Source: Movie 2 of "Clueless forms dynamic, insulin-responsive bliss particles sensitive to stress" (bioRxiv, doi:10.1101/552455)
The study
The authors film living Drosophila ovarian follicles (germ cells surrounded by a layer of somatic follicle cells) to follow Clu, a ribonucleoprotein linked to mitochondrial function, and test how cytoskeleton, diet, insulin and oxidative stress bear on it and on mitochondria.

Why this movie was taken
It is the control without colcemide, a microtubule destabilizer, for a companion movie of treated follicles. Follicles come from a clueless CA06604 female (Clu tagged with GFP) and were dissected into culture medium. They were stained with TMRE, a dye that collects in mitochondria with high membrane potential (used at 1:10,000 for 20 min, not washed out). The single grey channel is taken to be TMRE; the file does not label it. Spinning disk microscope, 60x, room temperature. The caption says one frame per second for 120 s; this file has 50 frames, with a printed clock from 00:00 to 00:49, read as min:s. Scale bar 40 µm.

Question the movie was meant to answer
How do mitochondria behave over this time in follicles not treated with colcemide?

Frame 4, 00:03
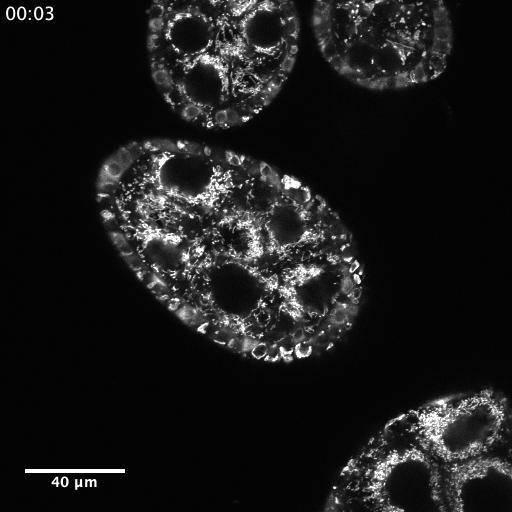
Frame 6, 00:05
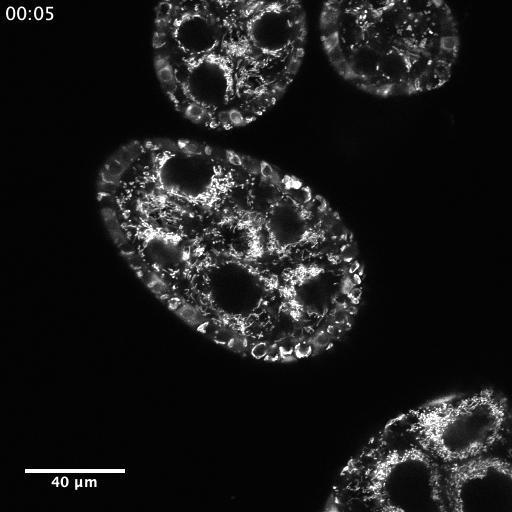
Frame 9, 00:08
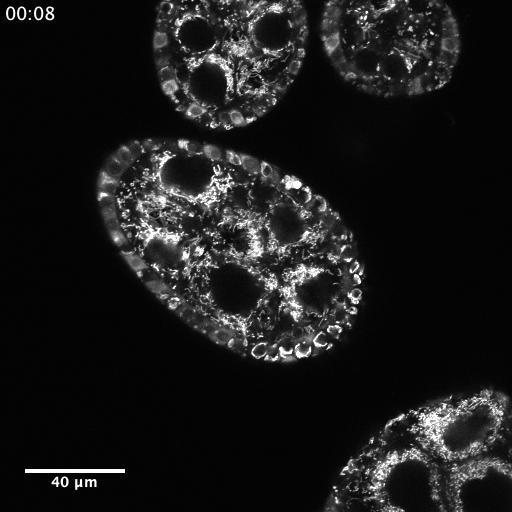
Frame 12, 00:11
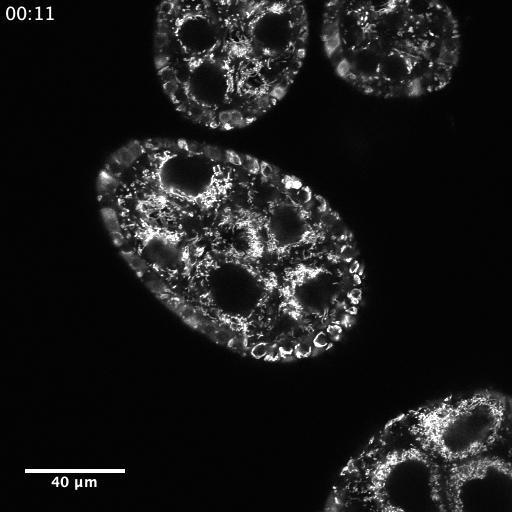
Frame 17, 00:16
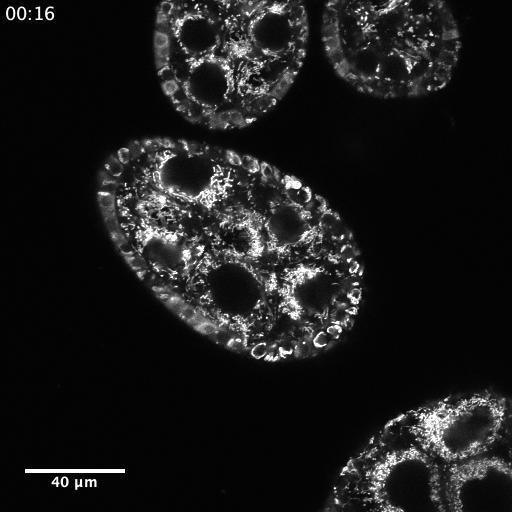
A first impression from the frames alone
Single follicle cells discharge all their visible mitochondria within about a second, and some recharge. Frames: sharp TMRE crescents or rings give way to cell-wide haze in one or two frames. The haze fades over seconds, and some cells later regain sharp mitochondria, while neighbours are out of step. Knowledge: depolarized mitochondria release TMRE, and illumination of TMRM-loaded myotubes causes reversible flickering (PMC4244163). Inference: the mitochondria of a follicle cell act as one excitable unit, perhaps through pore opening triggered by light. The movie was taken as a motility control, and the background mentions no such activity.

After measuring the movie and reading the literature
Fly follicle cells abruptly empty their mitochondria together
In cultured fly egg chambers stained with a voltage-sensing dye, single surface cells release most of the dye from their visible mitochondria within a second or two, fill with dye haze, and in many cases recharge seconds later, while the germ cells inside almost never do so.

What cannot be tested here comes first: no dye-independent mitochondrial marker, dye or light series, scavenger or calcium signal is available. The event can be described; its trigger and mechanism cannot.

Follicle cells in this control movie are not steady. A bright crescent is present through frame 12 and gone at frame 13, replaced by a glow filling the cell; at frame 29 it is back. In that step the mean is unchanged (109, then 107) while background rises from 49 to 84. Over 20 discharges the median mean ratio is 0.97 and background ratio 1.37: dye moves from mitochondria to cytoplasm.

With one detector, 34 of 84 epithelial sites in three follicles discharge within 44 s (15/47, 9/20, 10/17), against 3 of 93 germline sites in the central follicle. Simulated discharges were found at 67/84 germline sites, so the contrast is not blindness, though the small follicle's sensitivity was only 5/10. After recharge the mitochondria lie in the same place (median correlation 0.70 over 17 cycles, control -0.07), which argues against focus. During haze, however, the correlation is also 0.75: faint structure usually survives, so the first reader's 'all' is too strong.

Movie 8 (H2O2) repeats it strongly: cells haze and recharge again and again. Movie 3 (colcemide) does not: 0 of 50 epithelial sites, with simulated events found at 49 of 50, although stalk cells haze. That is one unmatched follicle with brighter mitochondria, so it is a lead on microtubules, not a result.

Neighbours are mostly out of step, with no excess at 30 pixels, but there is excess at 18-24 pixels and one adjacent pair hazed together. Pairwise coupling is open; a long-range wave is unsupported.

The best reading is reversible, often incomplete, near-simultaneous loss of mitochondrial potential within single follicle cells. Excitability, pore opening and light as trigger are inference. Haze in frame 1, no clear rise over time and a silent Movie 3 speak against accumulated light alone; unwashed dye, focusing light and culture remain candidates.

The paper does not report it. Fig. S2G shows hazy and sharp follicle cells side by side, without comment; Fig. S1 shows only microtubules. Whole-cell collapse and recovery with TMRE is known in cardiomyocytes (PMC2813265), and light-induced flicker in myotubes (PMC4244163). What remains new is the fly epithelium and the soma-germline contrast. It is chiefly a caution for TMRE imaging here, until dye titration, reduced light and an independent marker decide.

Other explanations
1. Out-of-focus motion: about 3%. Field stationary, mean conserved, background rises, pattern stays in place.
2. Plasma-membrane potential changes alone: about 6%. Total dye barely changes at discharge; may explain slow haze decay (inference).
3. Dye unquenching: contributes at most; could brighten haze with unwashed dye (inference), cannot move dye to the cytoplasm by itself.
4. Death or rupture: about 1%; cells recharge (27 recharges in three follicles).
5. Spontaneous physiology independent of dye and light: about 15% as cause; frame-1 haze fits, no dye-free evidence.
6. Spread between cells: central follicle shows no co-onset at 30 px (1.0; null 97.5% 1.33), but 18-24 px exceeds the null (1.99 and 1.43), which may be one cell width or adjacent coupling; lag 1 at -30 px is 1.41 against 1.33, borderline. In the uppermost follicle two adjacent cells stay hazy together around frames 10-13. Pairwise coupling is therefore not excluded; long-range waves are unsupported.
7. Microtubule dependence: Movie 3 is silent (0/50) and detectability was adequate (49/50 injected), but it is one unmatched follicle with brighter, denser, more saturated mitochondria and 3 h incubation.

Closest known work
Nearest: PMC2813265 (opened at passages): TMRE/TMRM-loaded cardiomyocytes, whole-cell mitochondrial depolarization and repolarization after a laser flash, ROS-coupled. Same: collapse and recovery across a cell, same dye. Different: deliberate flash, resolved intracellular wave, slow period (0.01 Hz), muscle. Left as new: occurrence in an intact fly epithelium without a deliberate stimulus, and near-absence in the germ cells of the same follicle.
PMC4244163 (opened): light-induced, CsA-sensitive TMRM flicker in myotubes; reversible dye release, but subcellular domains.
PMC13640666 (opened at passages): TMRE in fly follicles; signal largely unchanged for an hour, no flicker in passages read.
PMC4302609 (opened): follicle cells joined by ring canals and gap junctions; no mitochondrial flicker found.
PMC9852550, PMC3981180, PMC5331265: search openings only. Ten searches found no fly follicle-cell report.

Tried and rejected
Against or weakening: haze-period pattern correlation 0.75, not lower than pre/post 0.70, so pattern return does not by itself prove full discharge; in C and the clump it does fall (0.41; 0.27-0.73). Germline events 3 and 2 of 93 sites, 4 recharges. The Movie 8 germline gave 205 'discharges' at 3126 sites, where motion between 15 s frames and H2O2 damage make it useless as a control. Some Movie 8 sites do not regain their shape. The first block detector found only 6 events in Movie 2, versus 428 in Movie 8 and 1 in Movie 3, and was insensitive. Movie 3 gave 6 discharges with the other detector and 1; several lie on the stalk or neighbour edge, excluded in a check. First contour wrong, wrong coordinates in a check, both redone. Insulation between neighbours, claimed earlier, is withdrawn. Movie 8 periodicity not claimed.

